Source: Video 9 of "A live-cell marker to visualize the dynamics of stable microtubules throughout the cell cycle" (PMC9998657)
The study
The authors make a fluorescent probe from a truncated human kinesin-1 (residues 1-560) carrying the G234A "rigor" mutation, which perturbs its ATPase activity, fused to two copies of mNeonGreen. They test it in living cells as a candidate marker for a subset of microtubules, and examine its binding and its effects on the cell.

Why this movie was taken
To look at the probe at high time resolution alongside all microtubules. A small region of one live U2OS cell expressing the probe and mCherry-tubulin (a marker for total microtubules) is filmed by TIRF microscopy, which images close to the coverslip. The panels are not labelled; from their appearance, the left is the probe and the right is mCherry-tubulin, showing the same region. Contrast is inverted, so dark means more signal. There are 25 frames at 5 frames per second (0.2 s apart); the printed clock runs from 0.0 to 4.8 s. No scale bar is visible in the frames supplied.

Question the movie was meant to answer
Where does probe signal appear relative to the microtubules in this region, and how does it behave over time?

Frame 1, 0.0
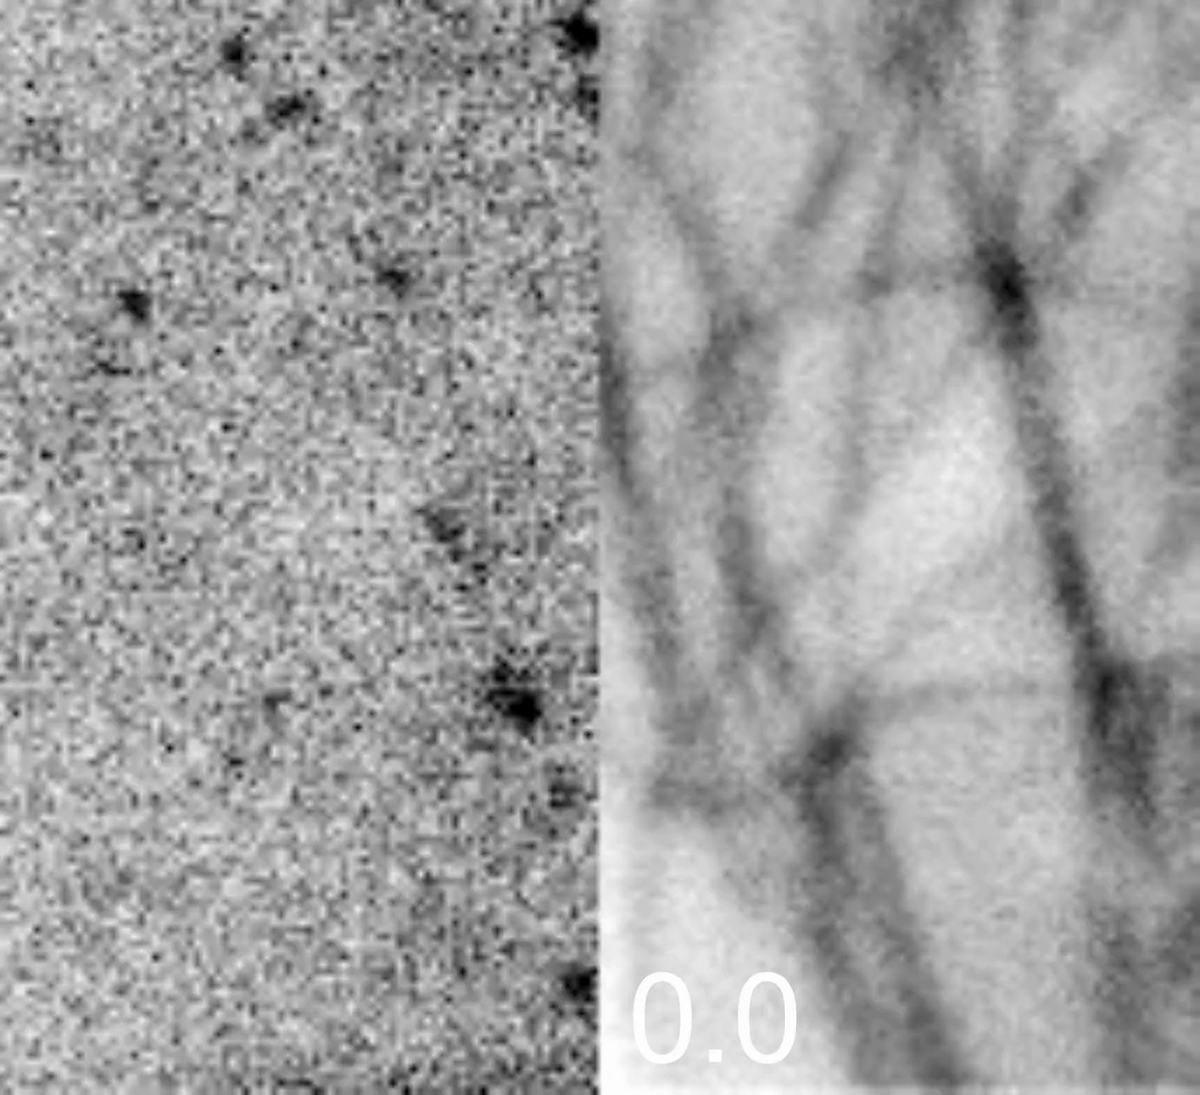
This is part of the microtubule network near the coverslip of a U2OS cell. Microtubules are hollow polymers of αβ-tubulin that give the cell tracks for transport. Many turn over within minutes, while a longer-lived subset gathers modifications such as acetylation and detyrosination, and in COS cells single kinesin-1 motors run mainly on that subset [PMC2749942]. Normal kinesin-1 steps along a microtubule by coupling ATP hydrolysis to cycles of binding and release. The G234A change disturbs that cycle, so the motor domains are expected to hold on tightly rather than walk. The movie asks where the probe sits and whether it stays, moves or comes off within seconds.

At the start, mCherry-tubulin shows a mesh of crossing filaments, with the strongest signal along one thick oblique track, probably a bundle or overlapping microtubules. The probe occupies only about ten scattered sites: some lie on or close to that track, including its dense crossing and the broad cluster lower down, others sit near thinner filaments, and a strong one lies at the upper edge beyond the crossing. The paired microtubules at the lower edge carry no clear puncta over most of their length, so binding looks sparse here. Low expression, a restricted set of preferred sites or brief binding could each explain this; one noisy frame cannot separate them, nor show whether a punctum is one molecule or several.

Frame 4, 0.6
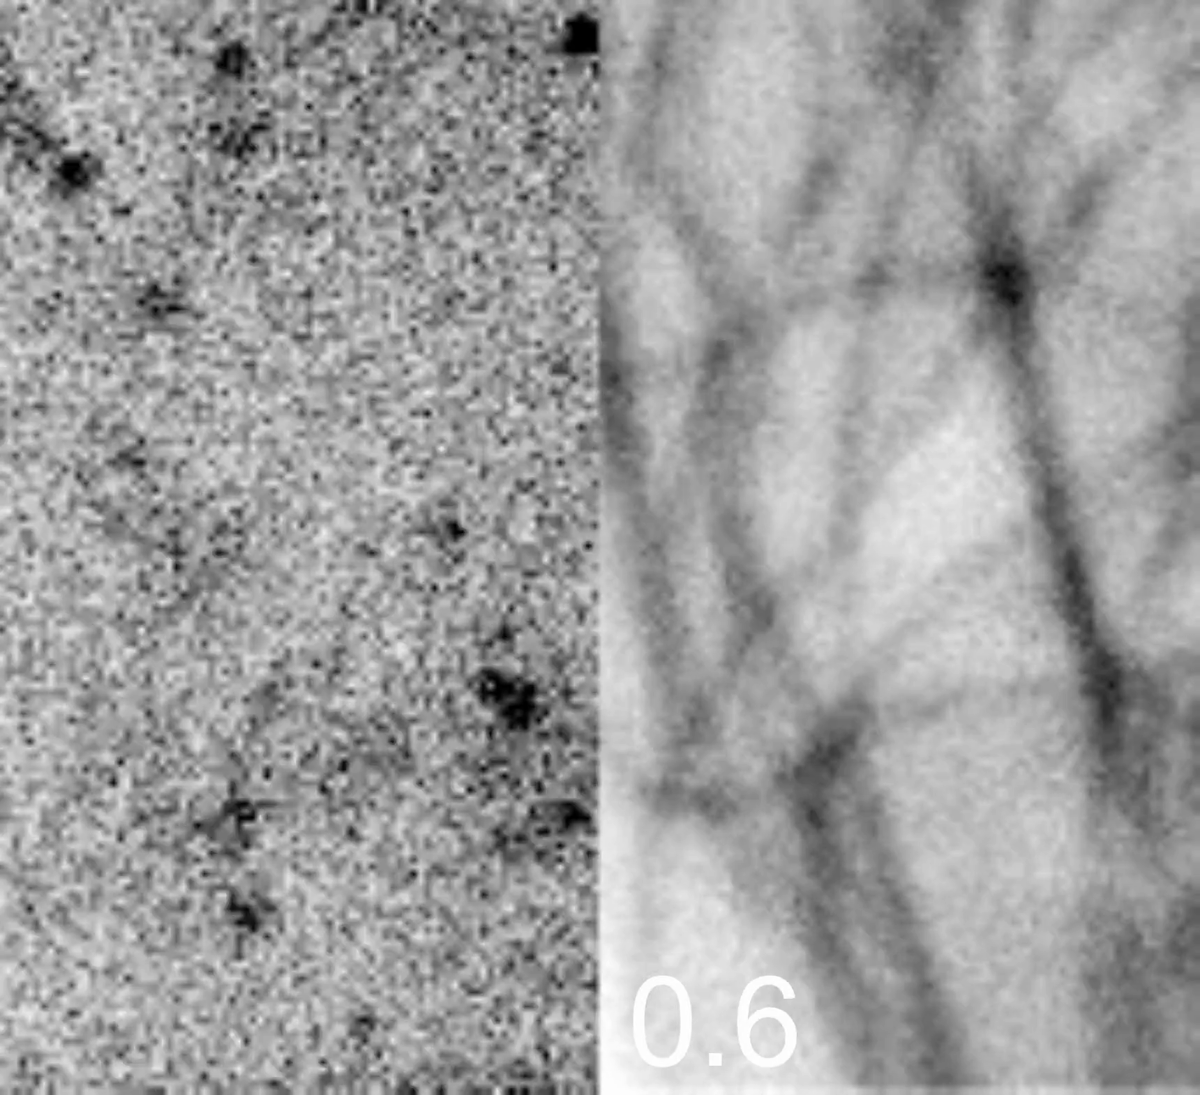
The probe population is exchanging within fractions of a second, while the microtubules beneath it barely shift, so filament movement cannot explain the changes. Signal at the dense crossing persists to 0.2 s and is gone by 0.4 s. Signal appears at the upper end of the paired microtubules at 0.2 s and is still there at 0.6 s, when another punctum has joined it farther along the same strand, so these microtubules can carry probe too. On the curved microtubule left of the thick track, a punctum lands at 0.2 s, is strong at 0.4 s and fades by 0.6 s.

The broad cluster on the thick track holds its place throughout, and the punctum above it stays too, though it is fainter at 0.6 s. Neither walks along the track, as expected if G234A blocks stepping. Short and longer dwells therefore coexist, which favours brief binding as one cause of the sparse pattern. Losses probably include unbinding, but blinking, bleaching or movement out of the TIRF layer could also remove a punctum. The cluster may persist because several probes occupy it, with individuals exchanging unseen.

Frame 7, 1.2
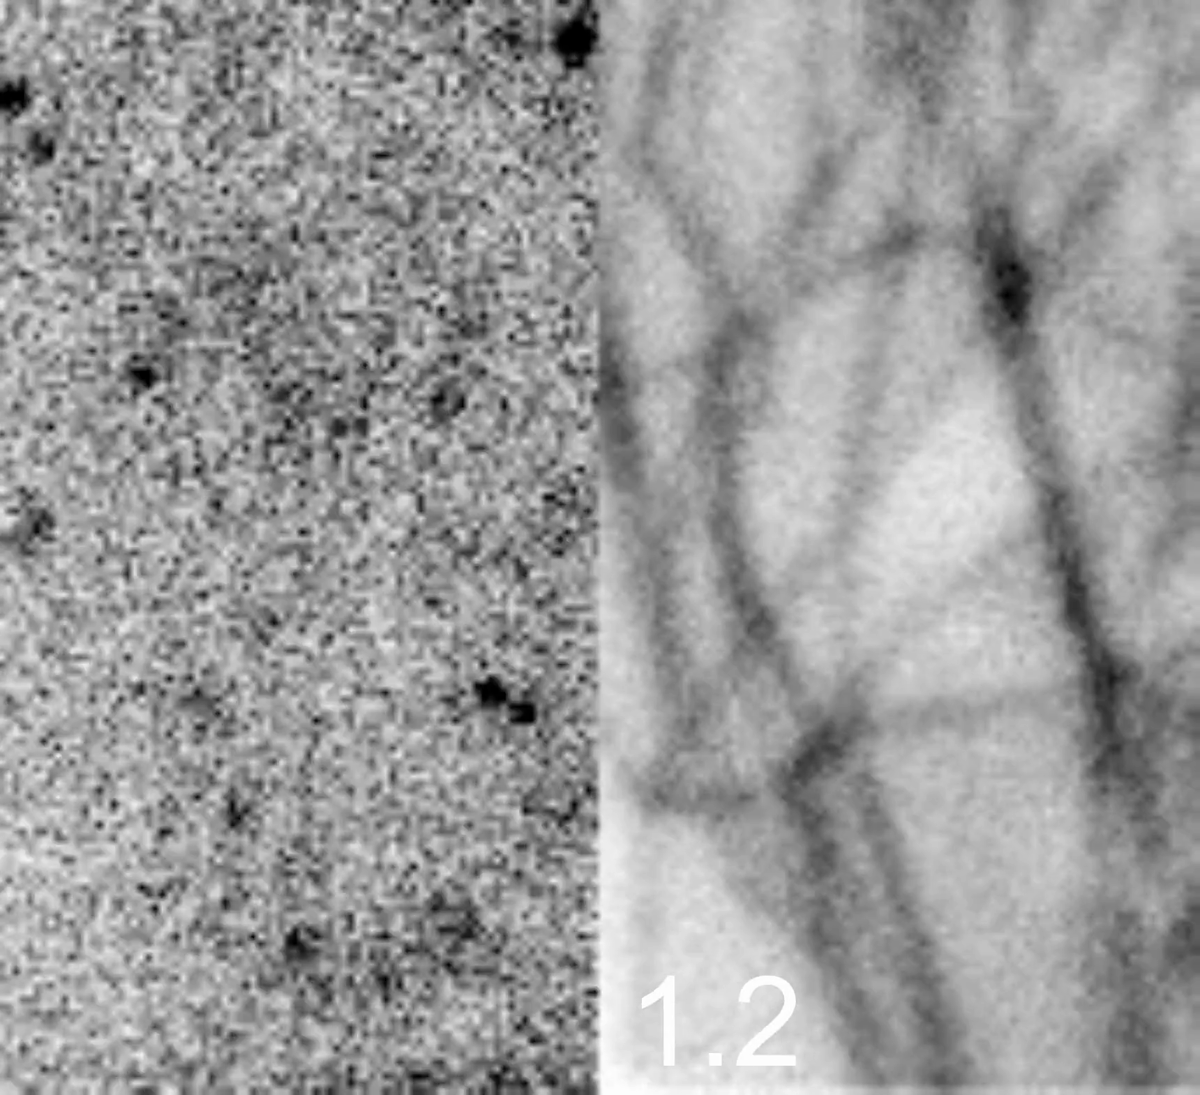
Probe molecules keep landing and leaving on the microtubules, with dwells from one frame to the whole interval. On the curved microtubule, one punctum lasts through 1.0 s and is lost by 1.2 s, while another appears just below it at 0.8 s and remains. Farther down, a diffuse spot shows clearly only at 0.8 s, perhaps a failed attachment or a probe passing through the TIRF layer. Other landings are held: one on the filament at the left edge from 0.8 s, and one partway down the right paired strand at 1.2 s. The punctum at the top of the paired microtubules persists.

The broad cluster resolves into two adjacent spots by 1.2 s, so it probably held several probes and has lost some. The punctum above it has gone. The dense crossing stays empty, so tubulin density alone does not set occupancy.

The network itself now moves in one place: the thin filament that arches to the crossing bows outward by roughly 0.3 µm, nearly all of it between 0.6 and 1.0 s, probably pushed by motors or cytoplasmic forces. Most probe turnover occurs without such movement.

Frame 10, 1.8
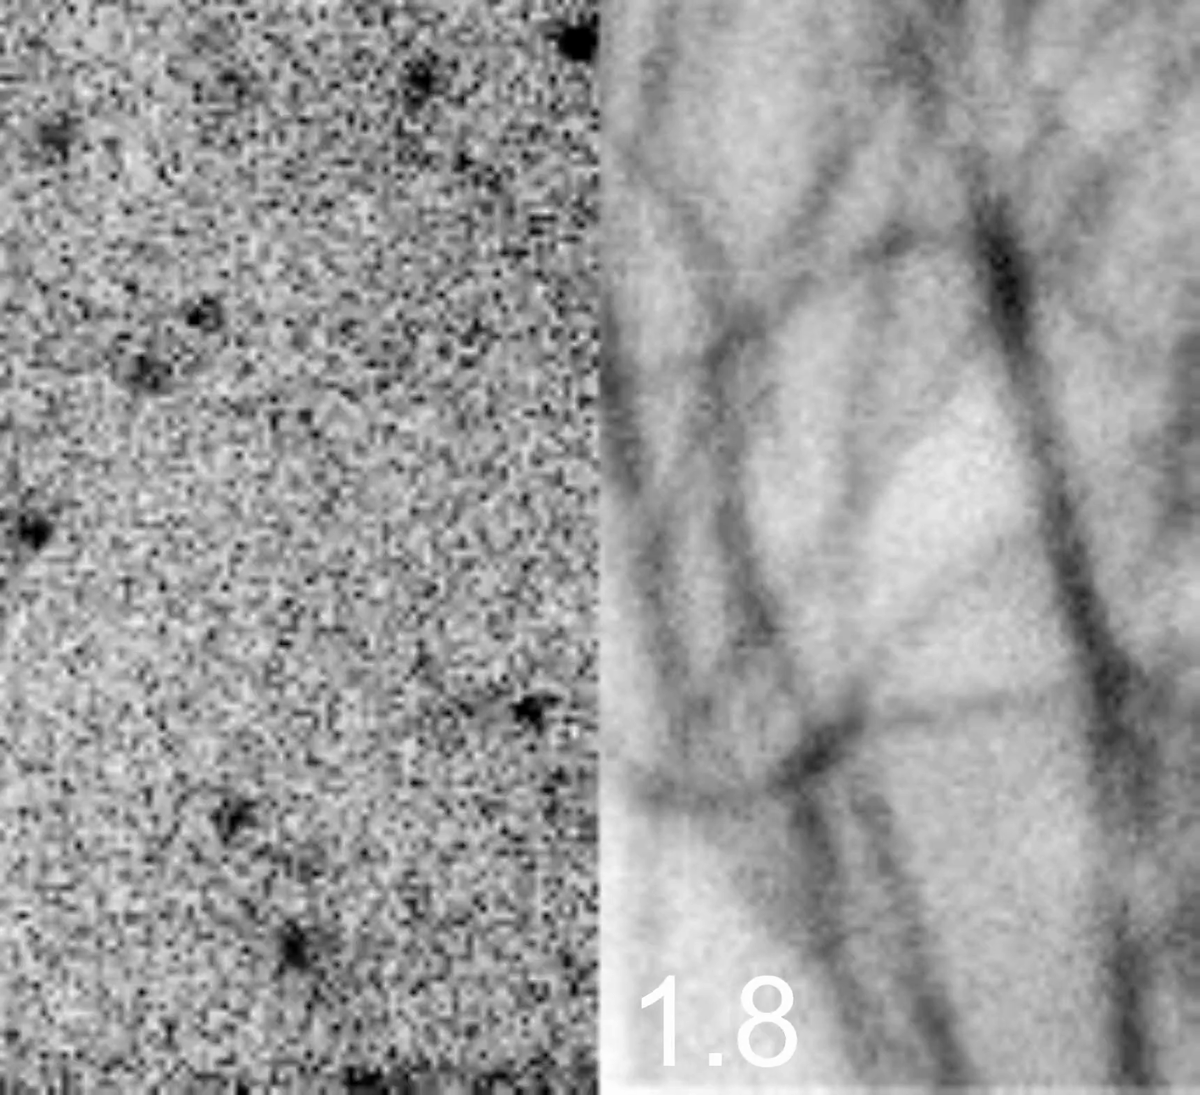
The probe keeps exchanging on the microtubules, and on the thick track occupancy falls again. Both adjacent spots are still there at 1.6 s; by 1.8 s the upper one is gone while its neighbour remains. This second partial loss supports the idea that the original cluster held several probes leaving independently, although bleaching would give the same steps.

Binding continues elsewhere. A new punctum arrives at 1.4 s near the thin filament joining the curved microtubule and lasts through 1.8 s, while a companion beside it is gone by 1.6 s. The older punctum on the curved microtubule has now stayed for about a second, as has the one on the left-edge filament. On the paired microtubules the upper site has carried signal since 0.2 s. The lower one is smaller at 1.6 s but still visible and is stronger at 1.8 s, a modest change that noise, blinking or a second probe could give.

None of the persistent puncta makes a clear run along its track, as expected for a rigor motor. The dense crossing remains unoccupied.

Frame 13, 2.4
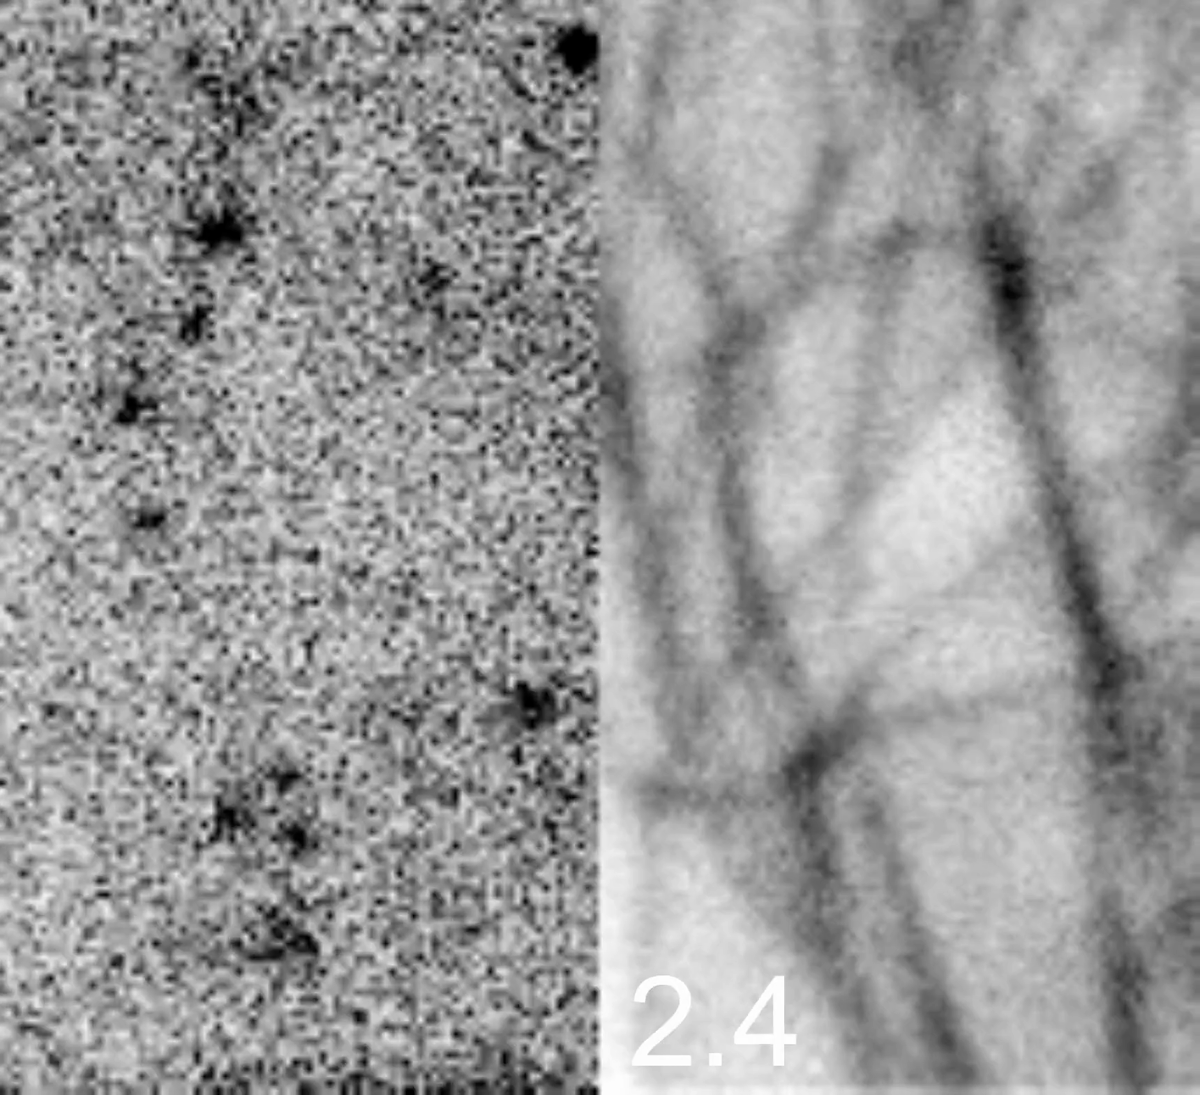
Probe landings and losses now roughly balance, so about ten sites stay occupied although their identity changes; microtubules are being resupplied from an unbound pool rather than simply losing signal to bleaching. The dense crossing on the thick track is occupied again at 2.0 s, strongest at 2.2 s and fading by 2.4 s, so its long vacancy was not permanent. Also at 2.0 s, probe contacts a short filament on the far side of the crossing for a single frame. A strong punctum lands at 2.2 s on the oblique filament above the curved microtubule, and the right-hand strand of the pair gains two near its upper end by 2.4 s. The left-edge punctum is gone by 2.2 s.

On the curved microtubule, the long-lived punctum appears about one spot-width lower between 2.0 and 2.2 s, then stays put. Loss with a new landing nearby is a likely explanation, though a short slip along the lattice is possible; one jump is not a processive run. Another punctum appears farther down, while the thick-track punctum holds. The microtubules barely shift, so exchange of probe probably drives these changes.

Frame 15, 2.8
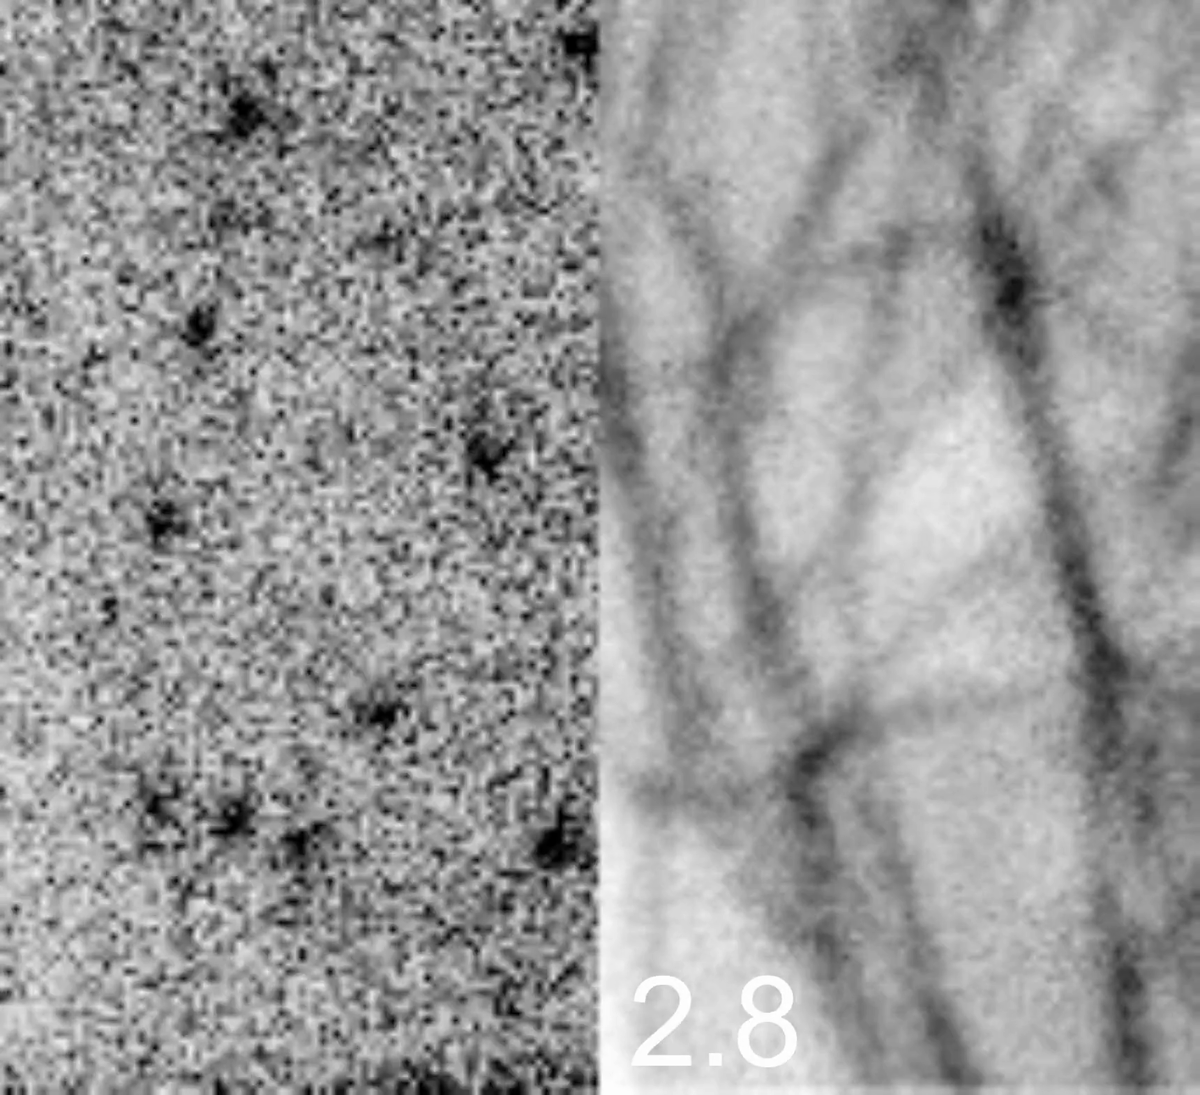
Turnover now reaches the longest-held site on the thick track: its punctum, the remnant of the original cluster, stays through 2.6 s and is gone by 2.8 s. In that same step the probe lands higher on the track and well below the lost site. The lower one could be mistaken for the old punctum moving. However, if a punctum's blurred width is about a quarter of a micrometre, that jump needs roughly 5 µm/s, several times the 0.83 µm/s measured for active kinesin-1 (1-560) in COS cells [PMC2749942]. Separate loss and landing is more likely.

On the oblique filament, a second punctum strengthens higher up before the earlier one fades; both are visible at 2.6 s, so this too is replacement rather than walking. The curved microtubule loses its middle punctum but keeps those on either side. The thin connecting filament lower down and the short side filament gain probe, so binding is not confined to the densest tubulin. The dense crossing empties again by 2.6 s.

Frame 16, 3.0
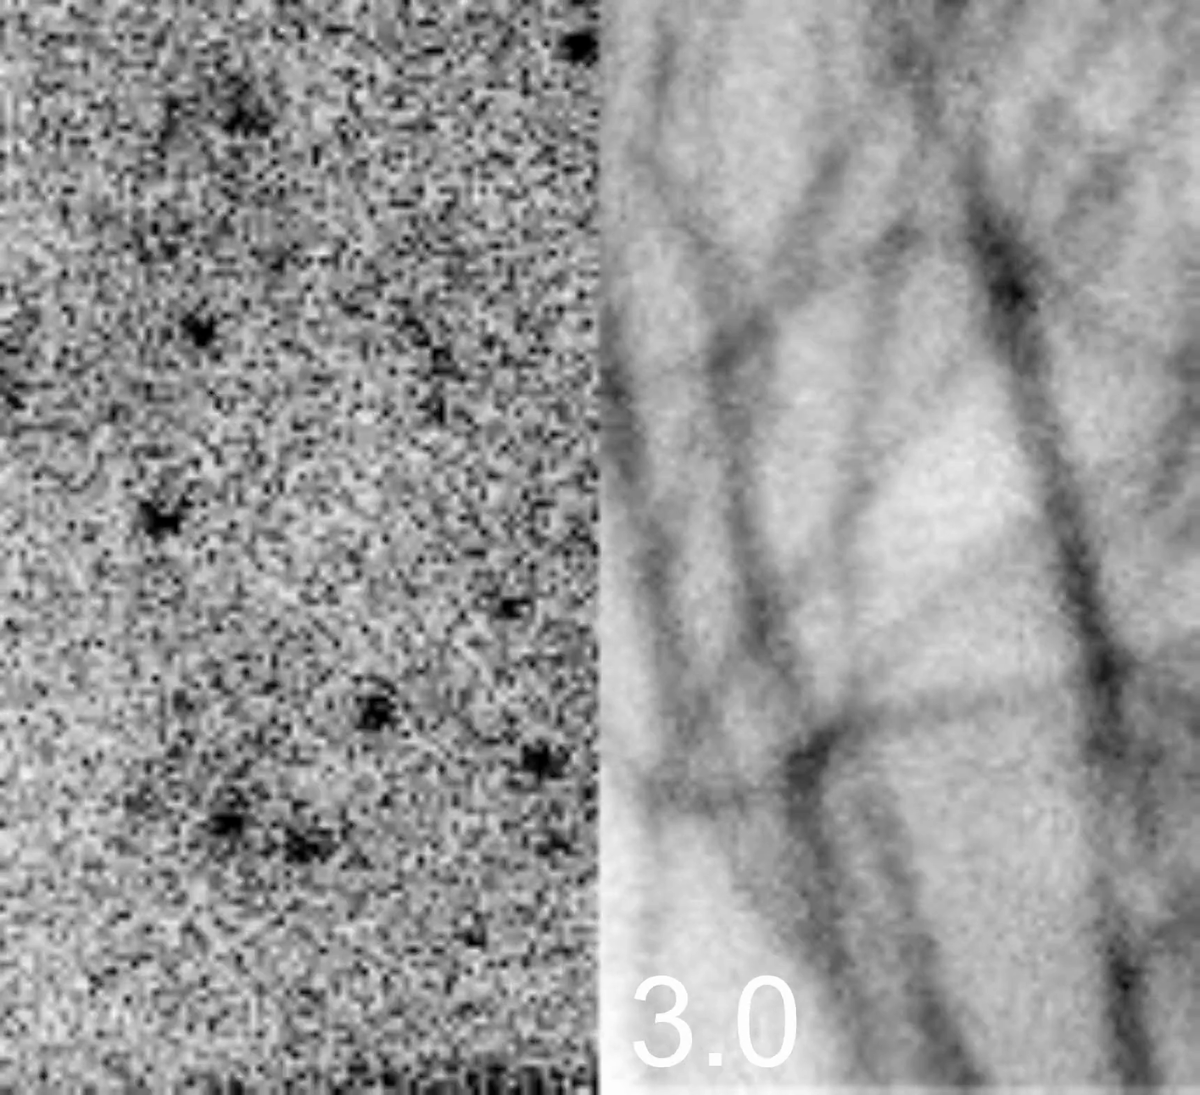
The probe on the thick track turns over almost completely in 0.2 s, while several sites on thinner microtubules hold, so short and long dwells occur side by side. The punctum that had just landed higher on the track is gone. A strong one now sits above the lower site, where only a weak remnant is left, and a smaller one lies farther up, near the bend. Using the same rough scale, a move from the lower site would need about 3 µm/s, faster than kinesin-1 usually walks and opposite to the previous apparent jump. With the remnant still in place, separate binding events remain more likely. Faint, drawn-out signal below the dense crossing could be brief contacts or noise.

Both curved-microtubule puncta, the connecting-filament punctum and one on each paired strand stay put, while the oblique-filament punctum weakens. The microtubules hardly move. These few sites cannot show whether the thick track really releases probe faster.

